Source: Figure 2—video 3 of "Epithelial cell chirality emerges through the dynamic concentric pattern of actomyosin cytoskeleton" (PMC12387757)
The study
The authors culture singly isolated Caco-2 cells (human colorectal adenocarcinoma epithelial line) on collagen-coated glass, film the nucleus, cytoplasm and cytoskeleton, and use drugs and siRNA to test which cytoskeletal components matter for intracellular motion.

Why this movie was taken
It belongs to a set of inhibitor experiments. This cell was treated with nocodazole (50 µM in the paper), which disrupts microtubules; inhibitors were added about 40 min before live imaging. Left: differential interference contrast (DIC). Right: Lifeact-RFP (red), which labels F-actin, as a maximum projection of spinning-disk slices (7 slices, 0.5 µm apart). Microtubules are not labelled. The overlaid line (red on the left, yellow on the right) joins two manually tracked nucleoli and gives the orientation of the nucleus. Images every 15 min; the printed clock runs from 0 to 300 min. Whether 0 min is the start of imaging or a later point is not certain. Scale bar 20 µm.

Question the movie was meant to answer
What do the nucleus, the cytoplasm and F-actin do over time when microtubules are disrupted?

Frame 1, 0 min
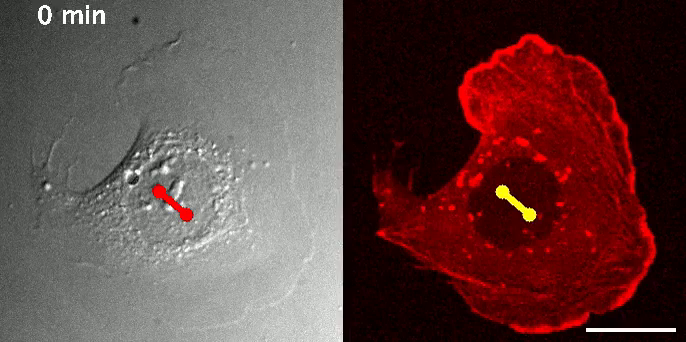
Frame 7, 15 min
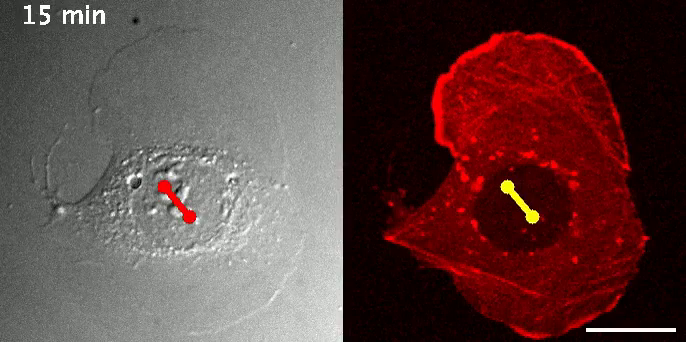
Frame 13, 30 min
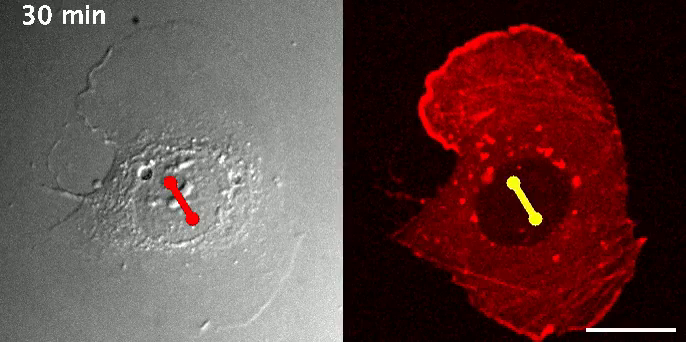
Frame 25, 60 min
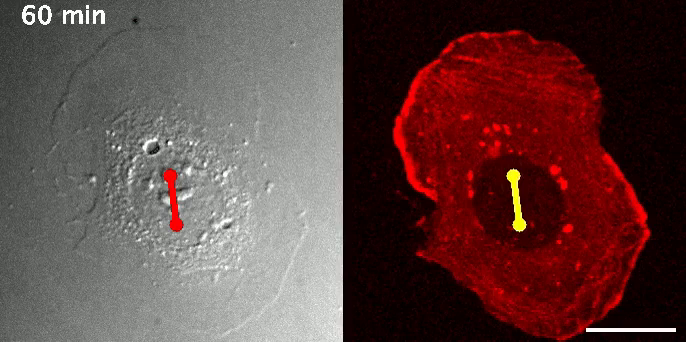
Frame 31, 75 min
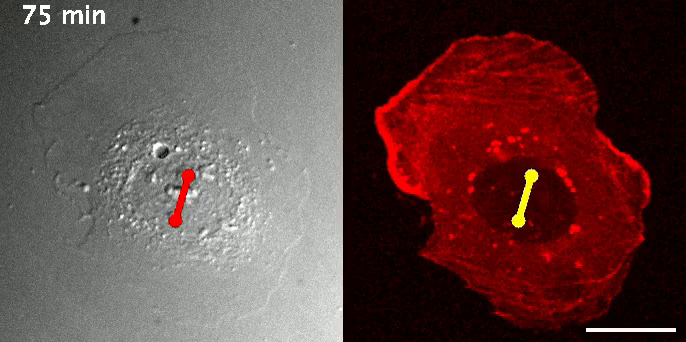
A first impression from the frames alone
The nucleus accumulates a net lead over the nearby cytoplasm, as if a slipping layer lies between them. Seen: the nucleolar axis turns about 245° clockwise over 300 min. The vacuole, judged from the centre of the Lifeact-excluded zone, passes from one flank to the other, only about 160°. It leads briefly (90-105 min and 150-165 min) but stays on nearly the same flank from about 225 min while the axis gains a further 50° or so. Known: LINC complexes normally tie the nucleus to actin, so a cytoplasm that passively drags a tightly bound nucleus should not end up behind it. Inference: torque may act on the nuclear surface itself, or the vacuole may lie in a slower layer at another height. The background does not mention differential rotation.

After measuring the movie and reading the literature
Nucleus turns somewhat further than one nearby vacuole
In the one drug-treated cell filmed, the nucleus turned clockwise further than one large vacuole beside it over five hours, by an amount that depends strongly on how it is measured and that could simply mean the fluid around the nucleus does not turn as one rigid body.

Tests that could not be run come first: no height information, no second nocodazole cell, no KASH disruption, and a cytoplasm-tracking method that failed on a comparison cell. The cause is therefore untested.

Single Caco-2 cells spin their nuclei clockwise. In this nocodazole cell the reader's numbers reproduce: the drawn nucleolar axis turns 247 deg in 300 min, and one large vacuole moves 157 deg round the nuclear centre. The axis flatters the nucleus, though. It joins two hand-placed points whose spacing doubles while the nuclear outline hardly changes, and in the first interval the texture does not turn although the line does. With the line masked out, nuclear texture gives 218-236 deg; texture plus two landmarks gives 193-216 deg. The lead is thus about 36-79 deg by these measures, not a firm 90.

Some measurements go the other way. In the best-tracked hour, 165-225 min, the nucleus turns about 17 deg and the vacuole 20 deg: no lead. In the last 90 min landmarks and texture give 43-68 deg for the nucleus against 14 deg for the vacuole, but patch tracking gives only 28-29 deg. The lead comes in bouts and partly closes.

Nothing reliable can be said about the rest of the cytoplasm. Ring texture could not be tracked at 15 min steps, and the same method failed in CK666. The count is one vacuole in one cell.

In DMSO, the only measurable comparison of three movies, a particle turns 412 deg against 401 deg for the axis. It shows no net lag, yet wanders between about 13 deg behind and 28 deg ahead. That wander matches the size of the late nocodazole lead, so the contrast is weak.

A slip layer or nuclear torque is not needed. The paper describes fluid driven dorsally over an immobile ventral side, with angular speed varying by radius, and friction turning the nucleus. Radial variation alone would not make a vacuole at 11-14 um lag, so this reading needs vertical shear, which was not measured. The paper reports unequal rotation in the opposite sense, debris faster than nucleus. Its two nocodazole figures show only nuclear angle, actin and microtubule loss.

I rate ordinary shear at 50%, tracking, tilt and method error at 25%, a locally held-up vacuole at 20%, and nuclear torque or slip at 5%. A decisive test would track many organelles and the nuclear envelope in 3D, with and without microtubules.

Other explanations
1. Manual nucleolus tracking, nuclear tilt or method error makes most of the lead. For: line length doubles, endpoints reach the rim, the first interval is overestimated, no lead in the best-tracked hour, and patches give only about 15 deg late. Against: two landmarks and three texture variants still leave about 29-54 deg in 210-300 min. About 25%.

2. The vacuole is held up or wanders locally (crowding, or the edge retraction on its flank at 225-255 min) and does not represent the cytoplasm. For: one organelle, stalling as that flank retracts; the DMSO particle also wanders. Against: Lifeact puncta appear to move little too, weakly. About 20%.

3. Torque on the nuclear surface or a special slip layer, perhaps unmasked by microtubule loss. For: the one DMSO object has no net lag. Against: n = 1 on each side, no envelope or height data, no KASH disruption. About 5%. The LINC premise is weak here: the authors saw no visible linkage.

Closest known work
Nearest opened: PMC12387757 (source). Same: Caco-2 nucleus and cytoplasm turn clockwise at unequal angular speeds. Different: there the faster component is ring debris, in SMIFH2. Left as new: only the opposite sign, for one vacuole in one nocodazole cell. The source also describes Kumar et al. 2014 (actomyosin flow rotating the nucleus); that paper was not found or opened. PMC6237597 (opened by passages): nuclear rotation in Caco-2 monolayers, no organelle comparison in those passages. PMC4269833 (title and opening only): active torques in the C. elegans cortex. Eight searches returned no paper measuring nucleus-organelle lag; the index is limited and older fibroblast nuclear-rotation papers were not reachable.

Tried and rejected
Ring rotation by polar texture correlation: smoothed versions are probably biased by the shape of the granule zone, and the high-pass version scatters by +/-50 deg and fails in CK666. Its synthetic test passed trivially and does not show power. Patch tracking over 15 min undershoots in fast intervals; its low nuclear values are reported above because they go against a large lead. Nuclear shape orientation was too round to use. The DMSO nuclear texture fit failed at 135-195 min because hand-set centres were poor, so that control rests on one particle and the authors' axis, the ruler criticised here. Vacuole and particle starting points were placed by eye, then refined. Lifeact puncta were too interchangeable to track. Frame check: 126 file frames hold one new image per six.

